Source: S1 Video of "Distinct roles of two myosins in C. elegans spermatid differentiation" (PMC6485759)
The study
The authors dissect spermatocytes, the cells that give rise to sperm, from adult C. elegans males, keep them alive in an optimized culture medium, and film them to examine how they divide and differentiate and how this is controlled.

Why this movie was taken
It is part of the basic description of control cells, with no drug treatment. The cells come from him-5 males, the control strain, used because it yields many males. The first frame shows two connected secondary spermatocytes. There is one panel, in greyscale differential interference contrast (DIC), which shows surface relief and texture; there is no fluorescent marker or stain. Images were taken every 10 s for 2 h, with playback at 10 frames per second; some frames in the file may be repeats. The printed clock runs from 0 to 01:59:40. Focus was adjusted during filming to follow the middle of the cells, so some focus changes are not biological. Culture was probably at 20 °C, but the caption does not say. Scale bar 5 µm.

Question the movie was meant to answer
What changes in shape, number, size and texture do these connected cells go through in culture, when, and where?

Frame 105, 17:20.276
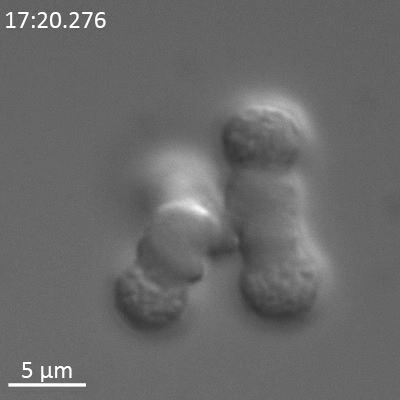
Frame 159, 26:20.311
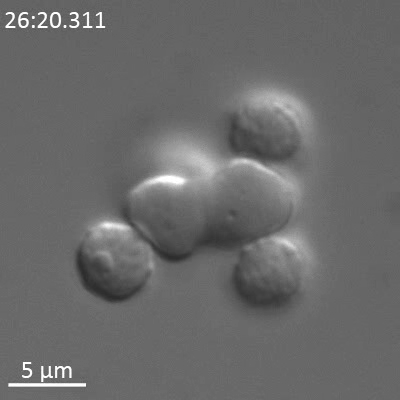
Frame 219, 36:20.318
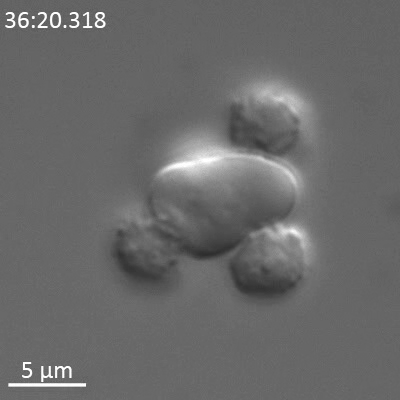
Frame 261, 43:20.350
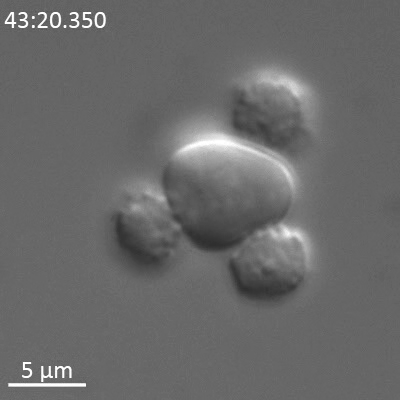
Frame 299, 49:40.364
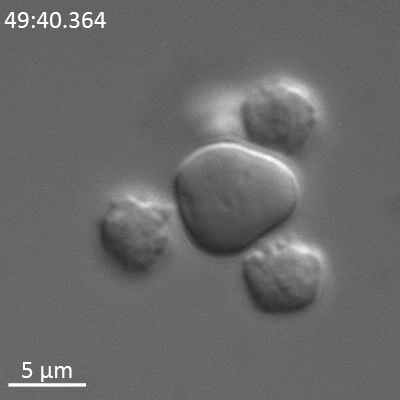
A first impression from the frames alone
Fusion looks lopsided: the leading cell's residual lobe swells while the partner's lobe gets smaller. The notes treat the fusion as symmetric rounding. By eye, the lobes are of broadly similar size at 24:00–27:20. By 30:40–34:00 the leading cell's lobe is clearly taller and the partner's lobe has become a smaller cap, before the waist vanishes by about 36:20. Established physics says that if two connected compartments differ in cortical tension or curvature, the one at higher pressure empties into the other. So this could be net cytoplasmic flow through the bridge from partner to leader, perhaps because the leader's cortex softened first (inference). The main alternative is that the leader's lobe was tilted and rolled into focus, since its fourth spermatid lay out of plane.

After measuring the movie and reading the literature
Lopsided merging lobes, perhaps a viewing-angle effect
In one filmed pair of sister sperm-forming cells, one leftover lobe seems to swell while its partner shrinks as they merge, but this single focal slice cannot tell real flow from tilting, and none of four other measured movies shows the same reversal.

The test that would decide this, lobe volumes in a Z-stack of this pair, cannot be run. One test I could run came out against part of my own reading.

Two sister secondary spermatocytes each shed a residual body, and the two bodies merge through the bridge left from meiosis I. In this one pair the merger does look lopsided. The leader's lobe starts slightly smaller, 22-23 against 28 µm², and by frame 207 reads 32 against 18 µm². A measure that needs no waist line agrees: the half-volume ratio goes from 0.84±0.06 to 1.79±0.16, then returns to 0.94. Part of the partner's loss is only the notch sliding past an almost fixed outer edge.

The cause is untested. The movie is one optical section, refocused by hand. The ratio crosses 1 just as an inclusion in the partner's lobe and the rim of the left spermatid leave focus, and apparent total volume rises 10-18%. A model with constant lobe volumes gives roughly the early and late ratios, areas and lengths if the leader's lobe is oblong and rolls into the plane while the partner sits about 1.5 µm off it. Tilt and focus could therefore suffice. But that model was hand-tuned, and a full roll should bring the leader's hidden spermatid into focus, whereas it remains a blur to frame 349. The ratio also climbs from 183 to 207 with no obvious refocusing. I put projection at about 50%, flow at about 25%.

The strong reversal is absent in 0 of 4 other measured movies in the sense that none shows it: half-volume ratios with the neck open stay near 0.68-0.84 in S3, 1.0-1.2 in S14, 0.9-1.2 in S5 and 0.76-0.97 in S4 with a rough mask. S3 shows a mild gain by the already larger lobe (waist ratio 0.79 to 0.63). In S5 the lobe richer in cortical myosin II is slightly smaller, the sign flow would give, but the difference fades. Whether the leader receives could not be tested, since sisters in S3 and S14 furrow almost together.

The paper says the bodies 'fused spontaneously'. Fig 1B prints this pair but jumps from 27 to 60 min. Figs 1-5, 7 and S1-S4 do not plot lobe sizes; stills in S4 Fig A and C look unequal by eye. Volume-amplifying flow between connected C. elegans germ cells is known in oogenesis (PMC8548275). I found no report for residual bodies, and this one pair does not supply it.

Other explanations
(a) Net cytoplasm flow from partner to leader, driven by unequal cortical tension: about 25%.
For: L gains nearly what R loses in area; R's cap radius falls 14%; the hidden spermatid stays hidden. In S5 the lobe with more cortical NMY-2 (top/bottom 0.90 falling to 0.62) is the slightly smaller one.
Against: starting cap radii are equal (2.80 and 2.82 µm), so curvature sets no direction; no tension marker in S1; in S5 the half-volume ratio moves only 0.92 to 1.19 and back to 1.04; 0 of 4 other movies reverse. No tracer of flow: the one inclusion was lost from focus.

(b) Ordinary fusion of truly unequal lobes giving a pear shape: about 15%.
For: S3 lobes are unequal from the start (waist ratio 0.79, then 0.63). Against: rounding alone should not reverse the order.

(c) Deformation by neighbouring spermatids: about 10%. The lower right spermatid presses on or overlaps R's lower edge, which rises about 20 px. It could flatten R but not by itself enlarge L.

(d) Tracing noise: rejected by the jitter test.

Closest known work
PMC8548275, Chartier 2021 (opened at passages), the nearest: connected germ cells in the C. elegans hermaphrodite undergo a hydraulic, two-balloon-type instability, some growing and others shrinking. Same: pressure and cortical tension move cytoplasm between connected germ cells. Differs: oogenic germline with a rachis, and measured volumes and fluxes. What would be left as new is only the setting, sister residual bodies with an opening neck, and this movie does not establish it.

PMC6485759 (source; opened by keyword): same cells and fusion, no lobe sizes or direction.

PMC9928585 (search abstract only): unequal cortical actin sets unequal daughter size in Drosophila; division, not fusion.

PMC9713428 (search abstract only): unequal cytoplasm partitioning in Auanema spermatocytes; within a division, not between sister residual bodies.

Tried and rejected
Hidden-spermatid test of the tilt reading: came out against a full roll; the glow texture measure is contaminated by the moving RB rim.
Automatic waist splitting in S3, S14, S5, S4: unreliable once pinch exceeds about 0.9 (jumps to the window edge), so late splits were discarded. This also discards apparent late waist ratios of 1.46-1.50 in S14, where the half-volume ratio stayed 1.03-1.14.
First S5 mask was fragmented and replaced. S4 mask includes parts of neighbouring spermatids, so its ratios are rough.
Sharpness proxy: confounded.
Inclusion as a flow tracer: lost from focus after about frame 163.
Leader in S3 and S14: the two cells furrow almost together, so not assigned.
Tilt model: feasibility with hand-chosen parameters, not a fit.

